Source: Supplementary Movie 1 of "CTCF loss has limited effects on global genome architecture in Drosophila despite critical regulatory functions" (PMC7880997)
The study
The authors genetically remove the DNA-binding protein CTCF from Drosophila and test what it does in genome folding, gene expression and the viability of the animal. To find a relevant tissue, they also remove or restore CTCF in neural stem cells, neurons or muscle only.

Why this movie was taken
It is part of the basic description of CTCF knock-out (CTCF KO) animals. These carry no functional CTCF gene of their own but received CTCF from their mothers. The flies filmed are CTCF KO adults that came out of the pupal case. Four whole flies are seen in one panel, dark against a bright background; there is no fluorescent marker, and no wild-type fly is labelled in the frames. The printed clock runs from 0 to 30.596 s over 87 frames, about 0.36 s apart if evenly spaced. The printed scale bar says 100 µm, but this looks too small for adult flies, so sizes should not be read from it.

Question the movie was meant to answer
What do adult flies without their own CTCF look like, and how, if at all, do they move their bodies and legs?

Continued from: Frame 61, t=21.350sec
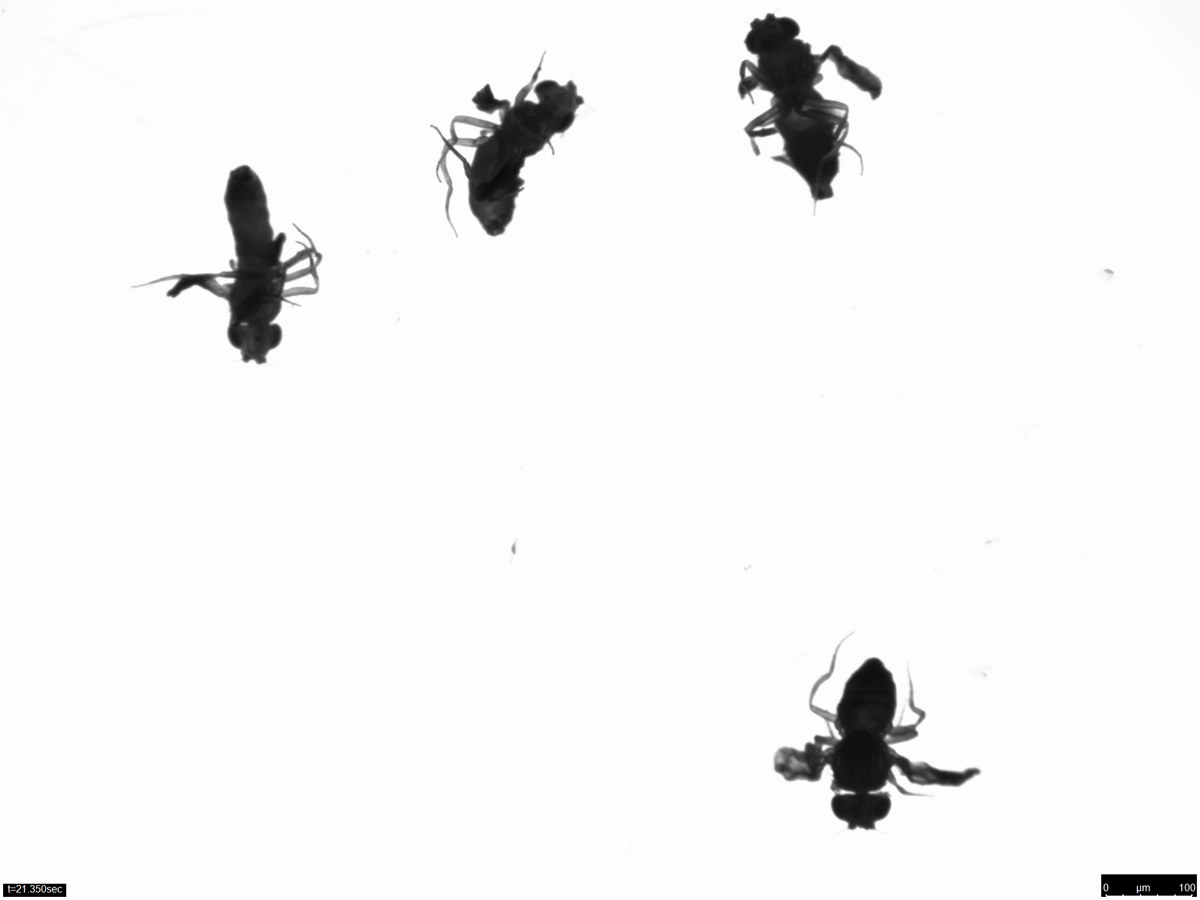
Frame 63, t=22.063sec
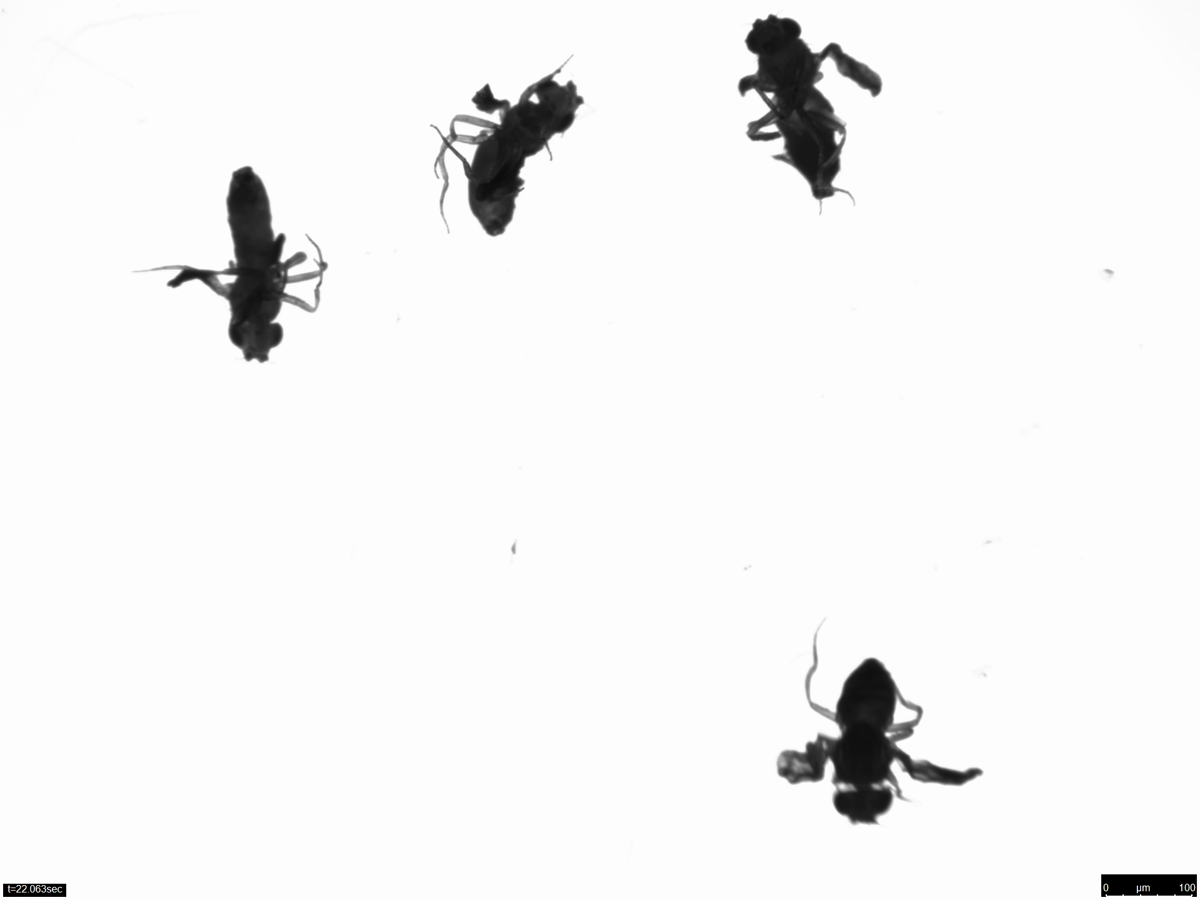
The flies use this short interval to move limbs and heads, with no travel. In the lowest fly the two hind feet shift in the same lateral direction: one swings away from the abdomen and straightens, while the opposite one folds in against it. The foreleg beside the head draws back and the head moves slightly toward the thorax, but thorax, abdomen and wings barely shift. The front of this fly also blurs, so it may have tilted or lifted slightly, with some leg force spent on posture rather than propulsion; that is a guess from focus alone.

The rightmost upper fly folds a foreleg against its thorax and sweeps a hind leg past the abdomen's end. Its neighbour swings a foreleg toward its head, and the leftmost fly spreads its bunched legs while its head tilts slightly again.

Opposing movements of the left and right hind legs show that the two sides can be driven differently. A single such movement is not the repeated alternation of walking, so sustained rhythm or effective loading still seems to be what is missing.

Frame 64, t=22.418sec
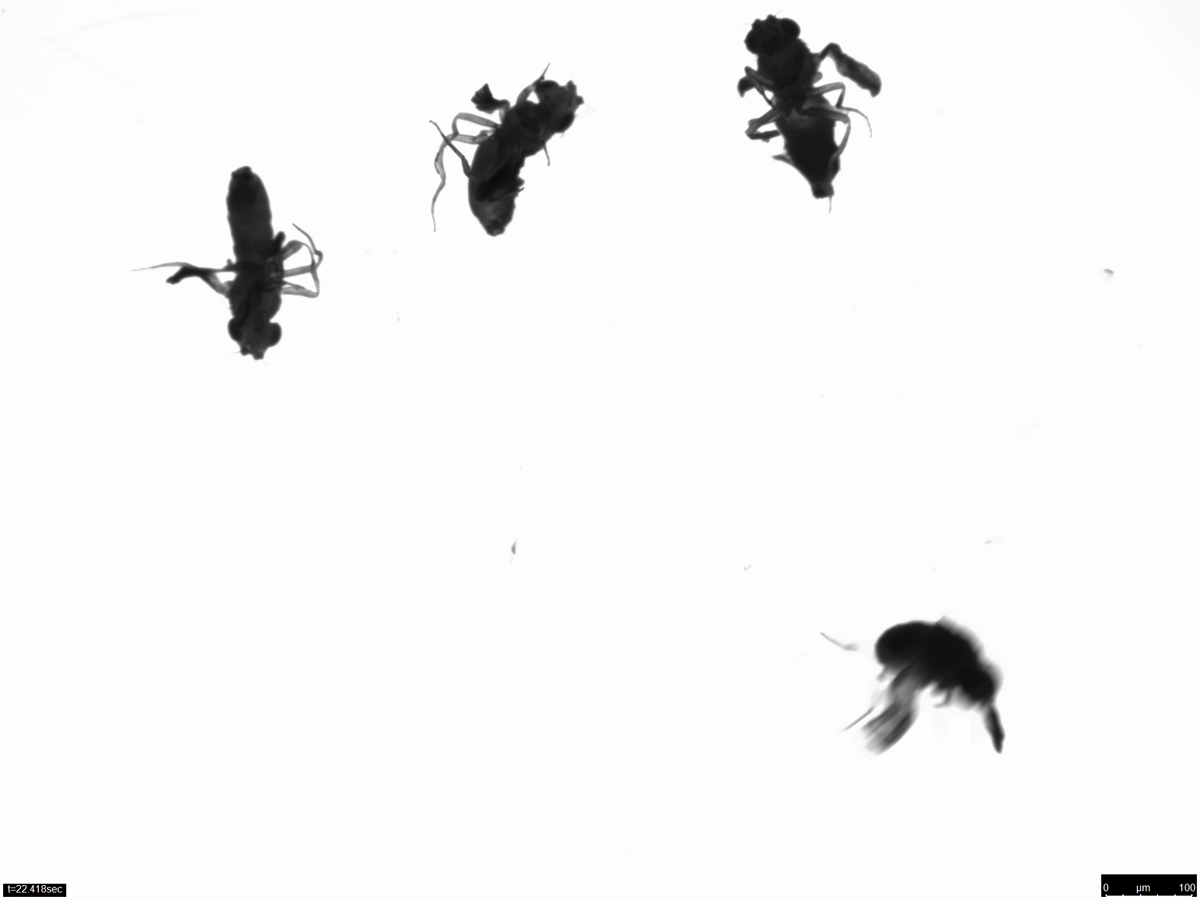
The lowest fly suddenly throws its whole body off its resting spot, the strongest action so far. Within 0.36 seconds its thorax moves sideways and backward by over half a body length, the head swings round, and the body, seen from above until now, appears in profile, probably rolled onto or toward its side. Streaked appendages and blurred edges suggest it is still moving or partly lifted, which supports the guess that its front was already rising.

A rapid leg push, perhaps like the escape jump that giant fibre neurons and the jump muscle drive in normal flies, could do this. So could a tumble during struggling; the take-off itself falls between frames. Either way, severe weakness and a wing firmly holding this fly down now look unlikely, and loss of posture points more to poor balance or coordination.

The rightmost upper fly draws a hind leg in from beyond its abdomen and its neighbour pulls back a foreleg, with no travel.

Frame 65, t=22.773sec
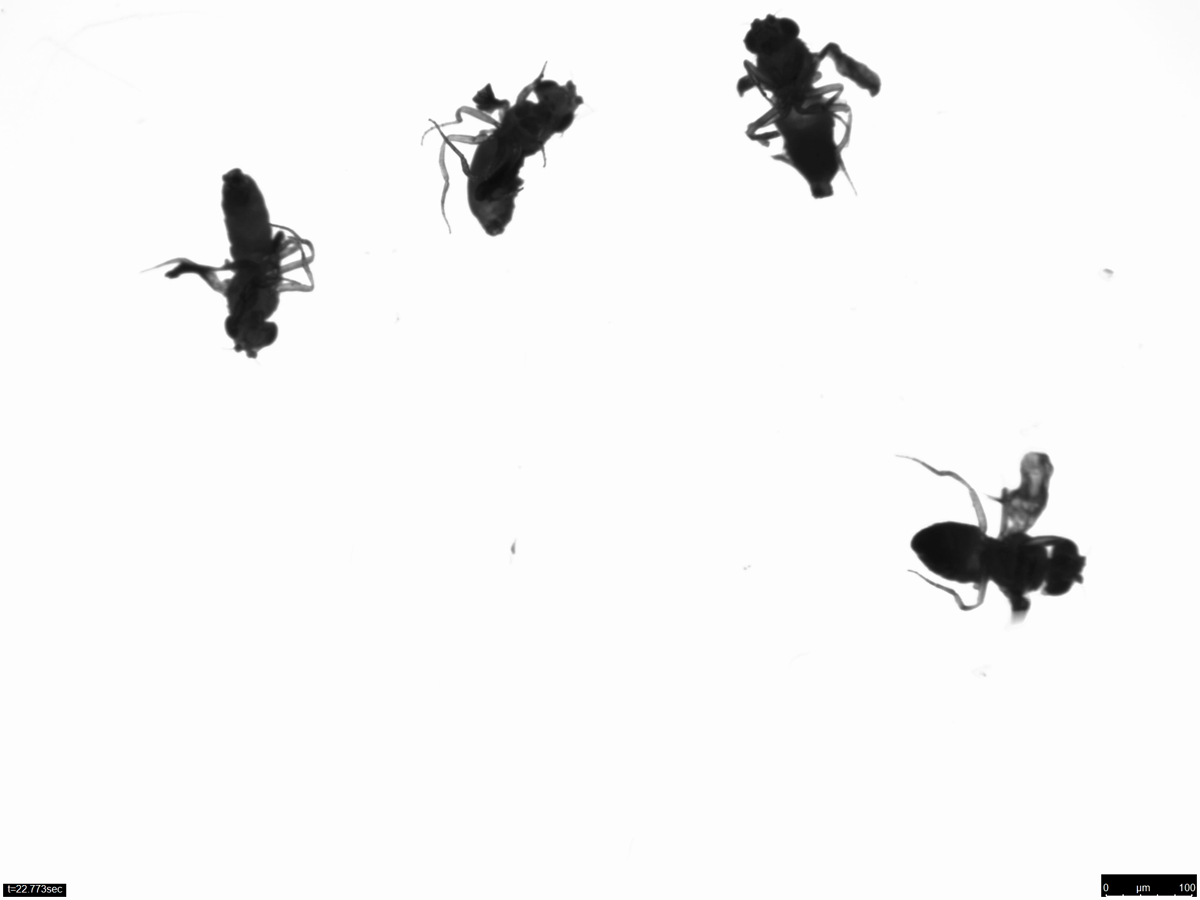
The lowest fly comes out of its tumble lying on its back, so it has lost the upright posture it alone had. Within 0.36 seconds its thorax travels by roughly another two-thirds of a body length, the trunk straightens out of profile and the hind legs spread to either side of the abdomen. Its underside now faces us: the leg bases and mouthparts are visible, the top of the thorax is not, and the translucent wing, still on the same side of the animal, appears on the opposite side from before. The sharp outline of most of the body suggests it has settled. The whole throw carried it about one and a half body lengths, wing included, so that wing cannot hold it down.

A normal jump ends on the feet or in flight, using leg feedback, the nerve cord and working wings. Here the push was strong but the landing was not controlled, which supports poor balance or failed coordination, although the unexpanded wings may also have unbalanced it. The dark wing pad's tip is still blurred, from landing or from flight muscles shaking the wings.

The upper flies only reposition legs, and the leftmost tilts its abdomen slightly. All four flies are now overturned.

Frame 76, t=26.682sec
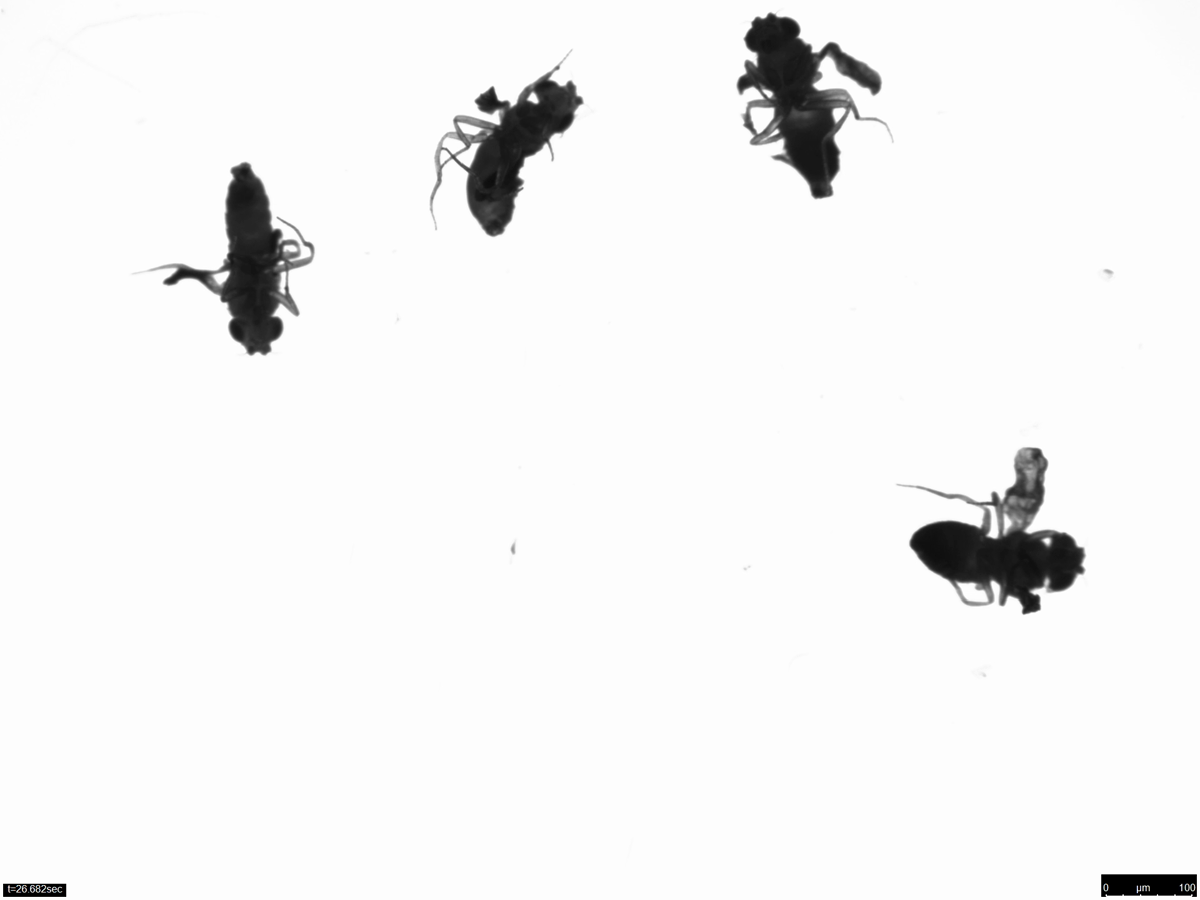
The lowest fly does not right itself after its tumble: for almost four seconds its trunk stays where it landed, on its back, while its legs keep working. Both hind legs reach outward within about 1.5 seconds, then the one opposite the translucent wing folds in, leaving its partner extended. Its motor drive therefore persists, but legs that wave above the body find nothing to push against, and no roll follows. Having moved in bursts while upright, it now behaves like the three flies that were overturned from the start, so posture explains much of their stillness.

The dark wing pad is sharp again within 0.4 seconds, so its blur was more likely landing motion than sustained flight-muscle activity. It later disappears against the thorax for about 0.7 seconds and comes out again, moved by wing-base muscles or pushed by a leg.

The leftmost fly spreads its bunched legs, curls a foreleg beside the head for about a second, and later extends a leg there. This could be a grooming fragment, but no repeated strokes appear. Its head becomes level and its trunk straightens, so posture can be adjusted without travel. The other flies also only reposition legs; the rightmost upper fly swings a hind leg away from its abdomen.

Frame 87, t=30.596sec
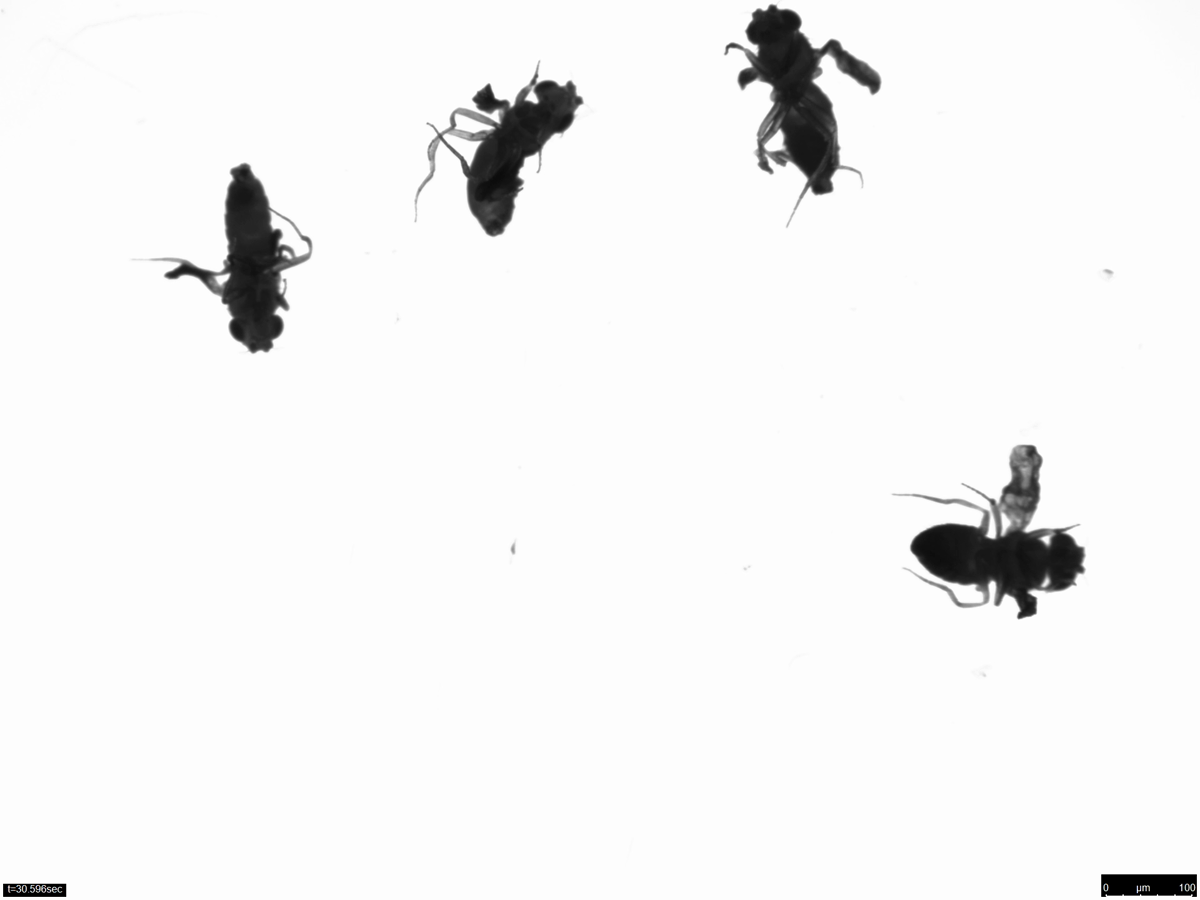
The flies end the movie alive and moving their legs, with all four on their backs and none righting itself. The lowest fly has now kept its trunk in place for almost eight seconds since it overturned. Its hind and middle legs mostly hold their pose, but both forelegs reach past the head, fold together over the mouthparts and the underside of the thorax for about a second, then extend again. The left and right forelegs can thus move together, perhaps as a fragment of grooming or righting.

The leftmost fly holds a foreleg at its eye for about two seconds, extends it past the head with the foot curled, returns it, then withdraws it. This strengthens the case for a head-grooming fragment, though regular strokes are still missing. One of its rear legs extends and folds twice, so some repetition is possible without other legs joining in sequence.

The rightmost upper fly tilts its abdomen and draws its legs across it, one reaching past its tip, as only an overturned fly would.

Motor output therefore persists while righting fails in every fly. Whether the fault lies in neurons, muscle or the unexpanded wings' burden cannot be decided here; tissue-specific CTCF removal and rescue can test the first two.

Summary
Adult flies walk when nerve cord circuits drive leg muscles in sequence, with sensory feedback maintaining posture and righting a fallen body. These four CTCF KO flies completed enough metamorphosis to form compound eyes, jointed legs and segmented bodies, but their wings stayed as unexpanded pads from 0 to 30.596 s. Their leg motor pathways work: individual legs bent, swept and extended throughout, and the leftmost fly also curled and straightened its abdomen. These movements never became sustained stepping.

The three upper flies lay on their backs for the whole clip and none righted itself; the rightmost shifted just under a tenth of a body length headward near 20 s. The lowest fly stood upright until about 22 s and made isolated shifts and lurches of up to about a third of a body length. During a sideways slide after 13.521 s, a hind and a middle foot stayed planted while its body moved away from them, so its legs can bear load. At 22.418 s it threw itself sideways and backward, and by 22.773 s it lay on its back about one and a half body lengths away. It then kept its trunk in place while its legs moved until the end. Strong force and single pushes are therefore possible, while ordered stepping and righting were not seen.

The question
The movie answers the question partly. It clearly shows that these KO adults have recognisable body parts, unexpanded wings (0, 9.609 and 30.596 s) and active legs, with changing leg poses across all the frames. Three of four begin on their backs and all four end there. They bend their abdomens, reposition single legs and sometimes lurch, but none walks, flies or rights itself; the largest displacement is the tumble around 22.418 s.

Four flies, about 30 s, no labelled wild type and unknown age after emergence limit the conclusion. The movie cannot say whether neurons or muscle are at fault, or show viability beyond the clip; in other work most such flies emerge but die shortly afterwards (PMC6116963). Unexpanded wings alone are an unlikely cause: in the paper's Supplementary Movie 3, animals lacking CTCF but given it back in neural stem cells walk upright for body lengths at a time even when their wings are crumpled.

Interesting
First, all four flies have unexpanded wings. This could mean failed bursicon signalling or weak haemolymph pumping, or simply recent emergence. I am sure of the shape, not the cause. Some flies in Supplementary Movie 3 keep crumpled wings although they walk, so wing expansion and walking may fail separately. Film from emergence for hours beside wild type, measure bursicon release, and restore CTCF in neurons.

Second, the lowest fly turned over during its tumble: the top of its thorax is visible before, its leg bases and mouthparts afterwards, and its translucent wing swaps sides as a flip predicts. Confidence is high. Its later stillness is thus a failure to right itself for almost eight seconds, as in its three companions. Timed righting tests beside wild type would show how severe this is.

Third, this fly produces planted pushes and an explosive movement but no stepping. Single-leg force and perhaps escape-like output may survive better than rhythmic coordination, although a passive tumble is possible. Confidence is low, from one animal. High-speed filming of foot contacts, giant fibre stimulation with muscle recordings, and neuron- or muscle-specific CTCF rescue could separate these explanations.

